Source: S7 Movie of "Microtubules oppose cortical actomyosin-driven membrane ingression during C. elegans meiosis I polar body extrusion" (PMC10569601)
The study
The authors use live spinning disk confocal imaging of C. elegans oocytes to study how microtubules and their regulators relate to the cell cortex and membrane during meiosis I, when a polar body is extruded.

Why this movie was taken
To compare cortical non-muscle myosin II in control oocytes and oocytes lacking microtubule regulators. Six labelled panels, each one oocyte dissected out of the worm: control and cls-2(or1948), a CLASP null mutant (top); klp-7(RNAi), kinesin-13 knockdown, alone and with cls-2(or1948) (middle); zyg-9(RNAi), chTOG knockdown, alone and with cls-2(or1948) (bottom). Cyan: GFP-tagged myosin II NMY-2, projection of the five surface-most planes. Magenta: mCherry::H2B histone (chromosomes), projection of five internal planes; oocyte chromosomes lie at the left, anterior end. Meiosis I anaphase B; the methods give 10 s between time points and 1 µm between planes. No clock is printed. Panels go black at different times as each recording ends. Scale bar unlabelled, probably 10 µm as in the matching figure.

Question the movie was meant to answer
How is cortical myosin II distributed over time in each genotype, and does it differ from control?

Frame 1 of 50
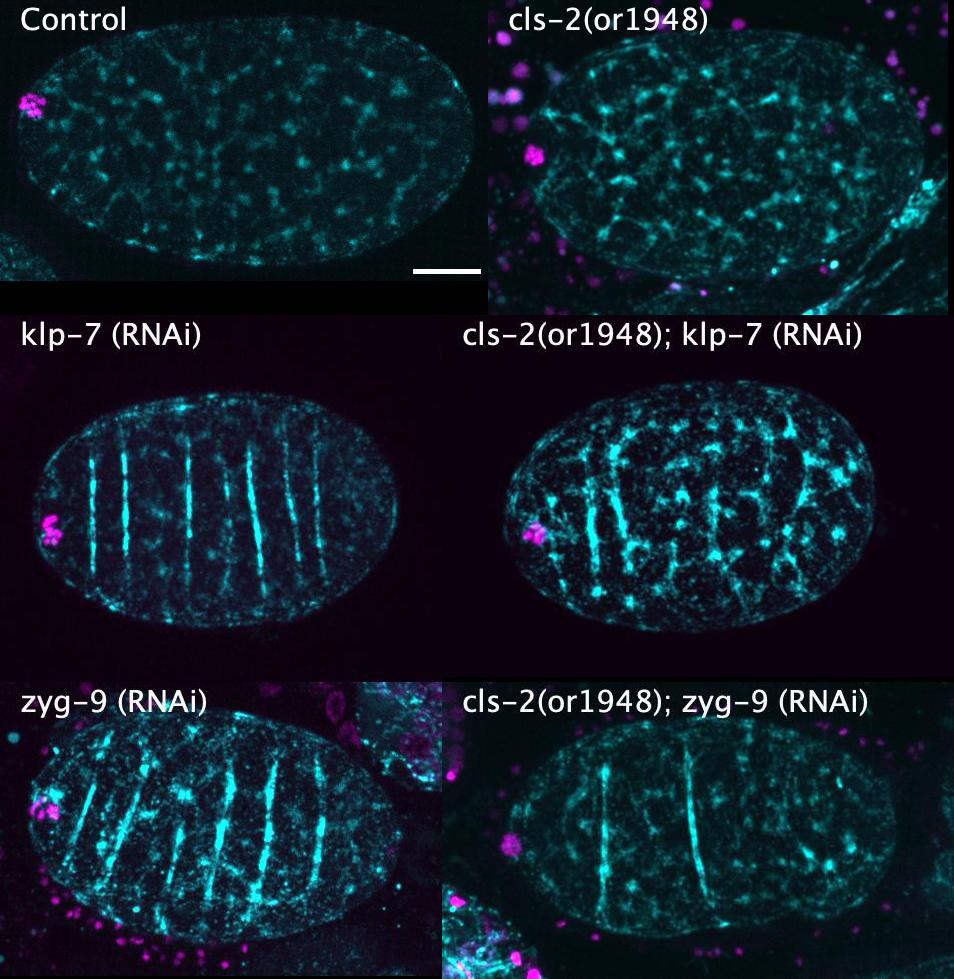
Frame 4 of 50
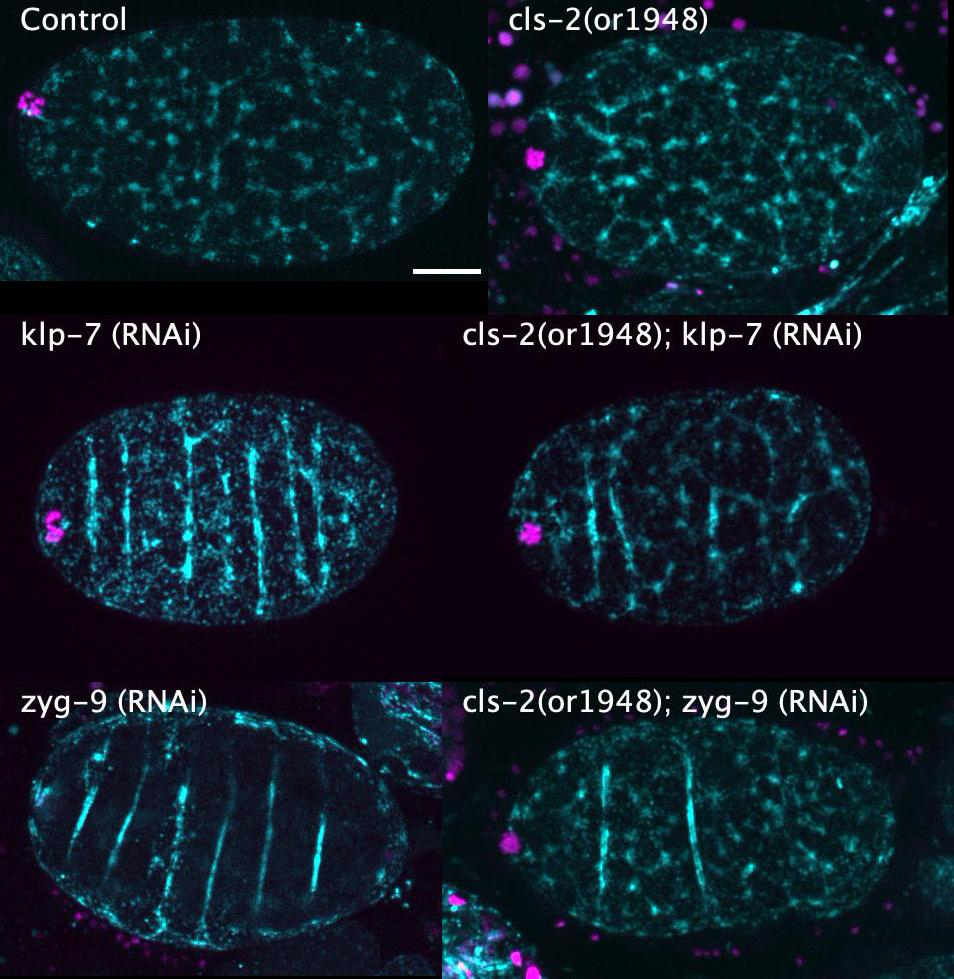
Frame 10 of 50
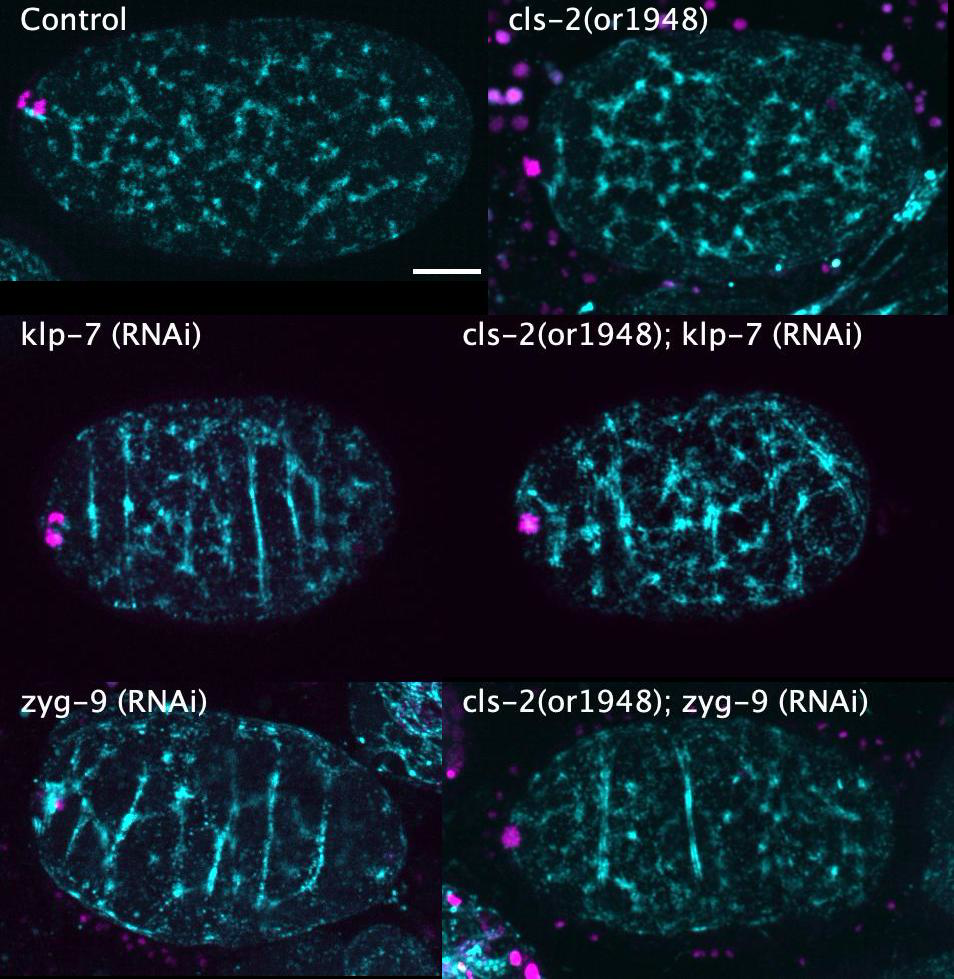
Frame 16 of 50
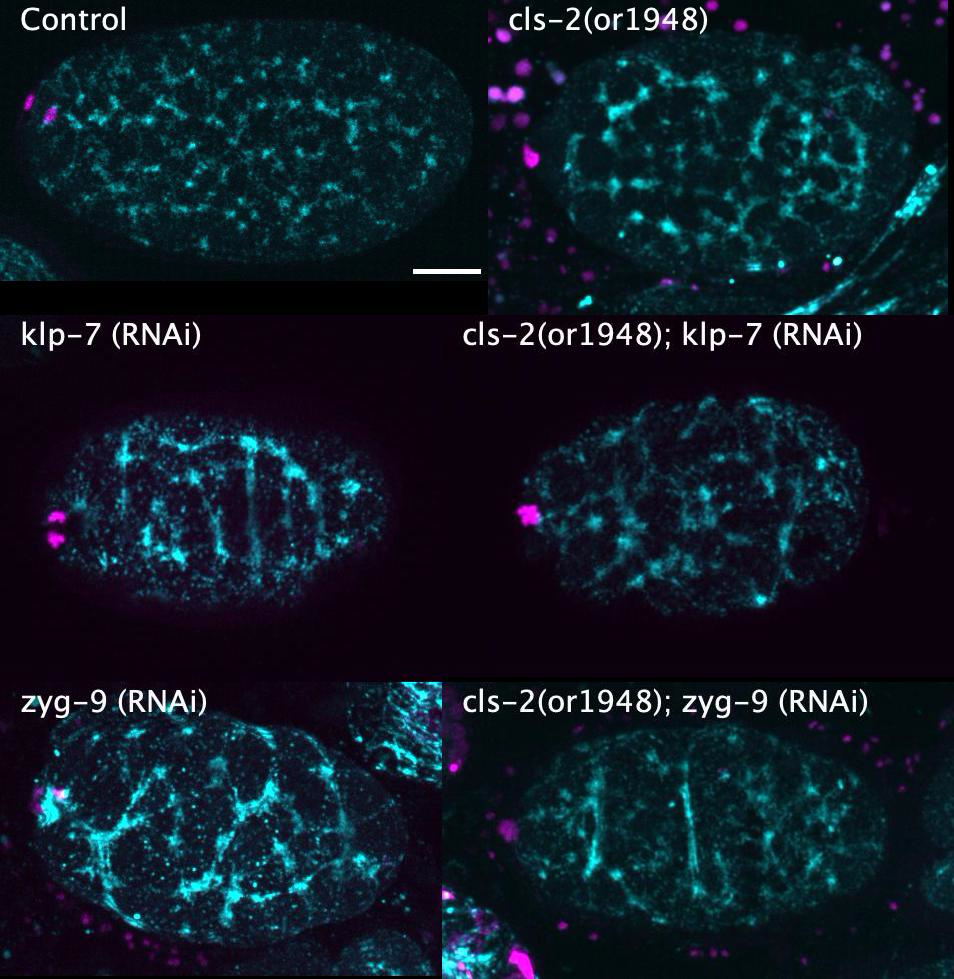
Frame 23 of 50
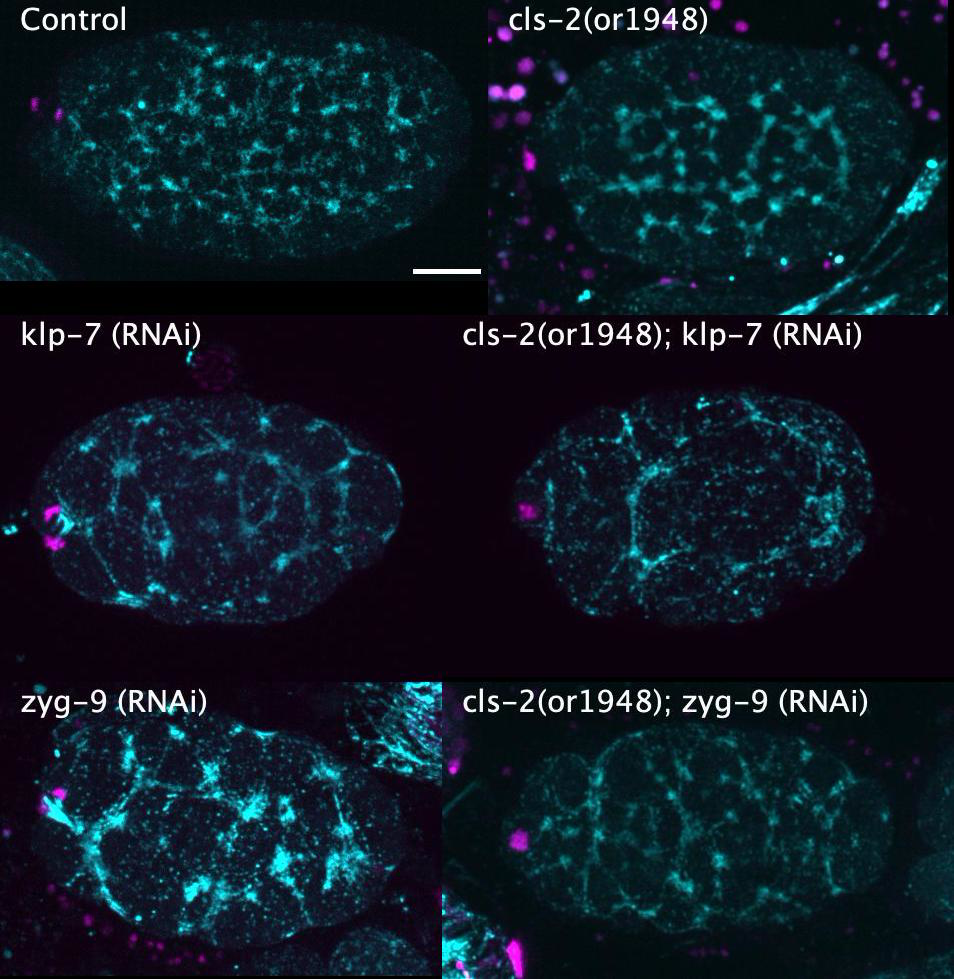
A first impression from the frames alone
Several roughly parallel transverse myosin bands, with fairly regular gaps in klp-7 and zyg-9. Seen: klp-7 and zyg-9 each start with a series of long bands across the short axis, separated by fairly similar gaps, while the doubles carry two strong ones. Control has none. In zyg-9 the bands remain as lines across a dark interior when the surface mesh leaves focus (3-6), suggesting folds. Inference: similar spacing suggests a mechanical wavelength, such as wrinkling of a tense cortex under lengthwise compression, rather than independently placed furrows. Loss of these regulators could change cortical stiffness. Mounting pressure or starting stage could also do it.

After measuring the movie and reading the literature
Crosswise myosin stripes in microtubule-regulator mutant oocytes
Worm egg cells depleted of kinesin-13 or chTOG begin the movie with long myosin stripes across the short axis that the control egg lacks; the authors already report this, and the even spacing that suggested mechanical wrinkling holds clearly in only one of the two single-knockdown eggs in the movie.

The cause of these bands could not be tested here: there is no stiffness measurement, membrane marker together with myosin, z-stack or uncompressed oocyte. The one test of a shared wavelength that could be run came out against it in klp-7.

What is seen is clear. Before and at the start of anaphase B, the control oocyte carries an even mesh of cortical myosin foci. All four klp-7, zyg-9 and double-mutant panels instead have myosin gathered into lines across the short axis (4 of 4, against 0 of 1 control and 0 of 1 cls-2). Orientation coherence at frame 1 is 0.73 in klp-7 and 0.48 in zyg-9, rising to 0.73 by frame 4, against 0.01 in control. Re-detected lines drift at most 0.6 um over about 60 s. Most orientation order is gone by frame 16, later in cls-2;zyg-9.

Even spacing holds in 1 of 2 single knockdowns. In zyg-9, six bands have gaps of 6.2-7.9 um (mean 7.0, CV about 0.1), far more regular than random placement (P<=0.001). In klp-7, gaps range from 3.5 to 9.9 um with P about 0.2; a stricter detector that missed weak bands gave P of 0.03-0.12, so that result is fragile. The doubles have two strong bands about 4 or 13 um apart. Other oocytes in S10 and S11 show single or curved lines and unequal gaps.

Whether the lines are folds is open. At frames 2-3 the zyg-9 panel changes abruptly, most simply in focus: the mesh fades while bands keep their positions. That fits a fold reaching below the surface, but the bands dimmed too, and bright bands outlast a dim mesh under defocus. In the membrane movie, klp-7 and zyg-9 sections are nearly smooth at first and notched later, in other oocytes and probably too late.

Mounting pressure alone is unlikely, since controls prepared the same way lack bands, though it could set orientation. Control rows starting as early or earlier make stage unlikely.

The source paper reports the finding: linear arrays, often parallel and transverse, in nearly all klp-7, zyg-9 and double-mutant oocytes, in Fig 11 and S10-S11. It also proposes altered sub-cortical stiffness as an indirect cause, unquantified. Related mechanisms are published: compressive flow aligning actin in the zygote and buckling of actomyosin sheets in vitro.

What is left as new is a 7 um regularity in one zyg-9 oocyte. Measuring spacing in many oocytes, with a membrane marker and full z-stacks, would decide it.

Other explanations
1. Wrinkling with a mechanical wavelength (the reader's idea), about 12%. For: zyg-9 oocyte, six bands at 7.0 um, CV about 0.1, P<=0.001; bands stay visible where the surface mesh is lost. Against: klp-7 gaps 3.5-9.9 um, P about 0.2; doubles about 4 and 13 um; several S10/S11 oocytes have one line, curved lines or unequal gaps. So 1 of 4 banded panels supports it.
2. Shallow furrows or folds without a preferred spacing (can coexist with the best explanation). For: the zyg-9 focus change. Against: bands also lost about a third of their signal, bright bands survive defocus better than dim mesh, and membrane central sections of klp-7 and zyg-9 are nearly smooth at the start of S3, with shallow notches later. S3 uses other oocytes, probably starts at anaphase B, and would miss folds at the coverslip face. Unresolved.
3. Mounting pressure or dissection as main cause, about 15%. For: oocytes lie between agarose and coverslip, and end-on views often show a flat upper face. Against: controls mounted the same way show no bands. Pressure could still set orientation. Not tested.
4. Starting stage, about 5%. Control rows start as early or earlier than klp-7 (-110 s) and zyg-9 (-90 s) in Fig 11 and show no bands. Earlier stages not shown.
5. Alignment by convergent cortical flow, known in zygotes, about 8%. Re-detected bands move <=0.6 um in 60 s; flow before the movie is unseen, and I did no flow-field measurement.

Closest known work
PMC10569601 (source, opened) is the nearest: same arrays, orientation, timing, genotypes and the stiffness idea. Left as new: only a spacing measurement in one oocyte per genotype (regular in zyg-9, not in klp-7).
PMC7571700 (2020, same group, passages opened): cls-2 membrane ingression and NMY-2 ring defects, some linear near chromosomes; the passages read do not describe serial transverse bands.
PMC5117871 (passages opened): compressive flow aligns actin into circumferential furrows in the zygote; same orientation and organism, but pseudocleavage and cytokinesis furrows at later stages, with measured flow.
PMC6018151 (passages opened): isolated contracting actomyosin sheets buckle into regular folds whose wavelength scales with thickness; in vitro, far larger scale.
PMC9477739 (not opened, abstract portion): actomyosin cortex activation through condensates in C. elegans oocytes; that portion does not mention bands.

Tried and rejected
First spacing run failed on the scale bar. The stricter column-median detector missed slanted bands in klp-7 and zyg-9 and made klp-7 look partly regular; the local-slope detector kept zyg-9 regularity but not klp-7. Ellipses were set by eye. Spacing in S10/S11 was judged by eye only, because figure pixels were not in the sandbox. S8 Movie end-on views could not tell a furrow sheet from projection and axial blur. S4 microtubule movie shows no matching transverse microtubule bands by eye, in different oocytes.

